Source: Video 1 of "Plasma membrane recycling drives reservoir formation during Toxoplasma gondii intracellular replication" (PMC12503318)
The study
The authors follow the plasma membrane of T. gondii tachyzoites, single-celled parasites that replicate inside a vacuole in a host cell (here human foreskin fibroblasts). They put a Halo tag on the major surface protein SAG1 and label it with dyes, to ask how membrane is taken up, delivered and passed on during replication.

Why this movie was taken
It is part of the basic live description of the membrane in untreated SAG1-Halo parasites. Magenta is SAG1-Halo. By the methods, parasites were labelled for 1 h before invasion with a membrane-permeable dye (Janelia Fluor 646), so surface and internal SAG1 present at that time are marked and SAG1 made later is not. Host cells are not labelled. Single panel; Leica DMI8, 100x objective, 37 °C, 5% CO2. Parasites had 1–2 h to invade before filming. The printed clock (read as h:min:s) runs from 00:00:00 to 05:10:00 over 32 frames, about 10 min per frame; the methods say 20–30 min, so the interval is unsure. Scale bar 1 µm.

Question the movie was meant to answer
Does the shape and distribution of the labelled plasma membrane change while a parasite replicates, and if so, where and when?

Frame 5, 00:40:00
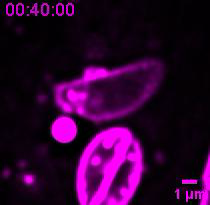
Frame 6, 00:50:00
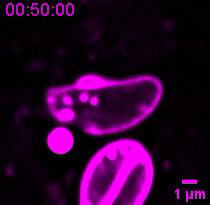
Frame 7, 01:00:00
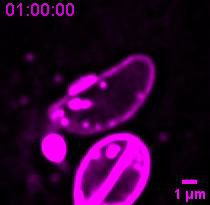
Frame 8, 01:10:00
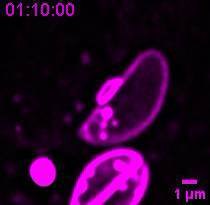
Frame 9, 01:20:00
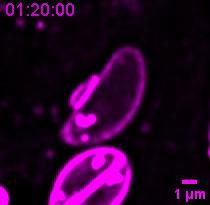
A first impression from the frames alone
A double-walled plasma membrane sac grows on one flank well before visible division and stays attached. Seen: a patch about 1.7 µm long in frame 5 opens a slit-like lumen by frames 8–9, reaches about 3.3 µm by frame 14, then stays near 3 µm to frame 21 while turning with the cell. It carries SAG1 labelled before invasion, so at least part of it is old membrane. The companion movie shows a similar sac, the PMR, outside the mother's IMC1 outline. Inference: it is a reservoir of surplus plasma membrane. The authors name the structure, so the phenomenon is not new, but the source of old SAG1 that fills it is not settled by this movie.

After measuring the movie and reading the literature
Toxoplasma's known membrane reservoir swells on one flank
In the one parasite filmed, a pouch of surface membrane grows on one side over roughly an hour of clock time and stays until the cell starts to split in two; it is the "plasma membrane reservoir" the paper itself announces, and stills of this same movie are printed as its Figure 7A.

First, the limits. This is one cell in one optical plane with one dye, so the sac's volume, the origin of its protein and its purpose cannot be tested here.

Toxoplasma divides by building two daughters inside the mother, which must then be wrapped in surface membrane. In this movie the one parasite that can be followed grows a membrane pouch on its flank well before it splits. I measured how far the outer edge stood out from the straightened flank, at a low threshold so that saturation would not matter, and repeated it with the line shifted and the threshold varied. The pouch is 1.7 µm long at frame 5, 2.2-2.3 at frames 6-8, 2.9 at frames 9-10 and 3.3 at frames 11-12, then about 3 µm with no clear trend to frame 21. A lumen between two walls is clear in frames 7-13 only. The first furrow follows at frame 22.

Some measurements blur this. Frame 4 gives anything from 0.2 to 1.8 µm depending on the line, so the start is uncertain. The cell turns at frames 4-5, and its section widens while the sac grows. Area dips after frame 12 and is largest at frame 21. The same flank was already brighter than the opposite wall in frames 1-4. Rolling of an existing sac could explain its first appearance, but less easily the lengthening through frames 5-12.

In the only other movie, SAG1 reaches 1.0-1.3 µm beyond the mother's IMC1 outline through frame 8 and 0.3-0.5 µm from frame 10. So the sac repeats in 1 of 1 and shrinks, but its growth was not filmed.

The biology is the paper's own. Figure 7A prints frames of this very cell with arrows on the sac, beside electron microscopy of untagged parasites. The text reports such loops in 93 ± 5% of dividing parasites, before replication, disappearing as daughters bud. The reader rightly said this movie does not settle the source of the old protein. Figure S8F shows both maternal and newly made SAG1 in one example; surface and internal maternal stocks are separated for the plasma membrane, not, in what I read, for the sac. The reservoir role is the authors' hypothesis. The nearest outside paper, PMC10105704, reports excess membrane when K13 is lost.

What remains is a growth curve from one cell: low interest.

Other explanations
1. Pre-existing sac rolling into view, or a changing section. For: the cell turns between frames 4 and 5, one plane only, frame 4 unstable, section widens during frames 6-19, flank already bright in frames 1-4. Against: cell width and length hardly change at 4-5; lengthening continues to frames 11-12 over several orientations. The decisive test, a z-stack, is not available. About 20% for the first appearance, about 7% for the whole growth.
2. Debris or an extracellular vesicle against the cell. For: bright bodies float in the field. Against: it stays on the flank for 17 frames; EM in the paper shows a fold lying on the membrane. The movie itself does not resolve a neck joining sac to parasite. About 2%.
3. Phototoxic or tag artefact. Against: found by the authors in fixed and in untagged parasites. About 2%.
4. Saturation or display scaling. Against: the low-threshold outer edge itself moves out 0.6-0.8 µm. About 1%.

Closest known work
Nearest: PMC12503318 (the source, opened): same structure, same cell, same timing. Left as new: only a length and area curve for one cell.
PMC10105704 (opened at passages): K13 or DrpC loss gives excess plasma membrane at the base and between parasites, read as failed re-uptake; a depletion phenotype, not a transient sac in untreated cells.
PMC4134349 (opened at passages): daughters pick up maternal plasma membrane as they emerge; no sac in the passages read.
PMC9947163 (opened at passages): K13 and micropore endocytosis; no such sac in the passages read.
PMC6611640 (abstract only): endocytic-secretory cycle in extracellular gliding parasites.
The source cites membrane reservoirs at division in Dictyostelium, human cells and Plasmodium; those papers were not opened.

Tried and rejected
Bright-band thickness at thresholds 140 and 200: merged with vesicles and driven by saturation. Whole-cell threshold area: merged with the neighbouring vacuole in frames 3-11. SAG1-minus-IMC1 area in S2 Video: jumped to other parts of the cell after frame 9; replaced by the ray measure of a check. Cell width in frames 20-21 and one value at frame 13: disturbed by internal spots, not used. Sac total fluorescence not attempted because the wall saturates. My earlier statement of a flat plateau and a firm start at frame 5 was narrowed after a check.

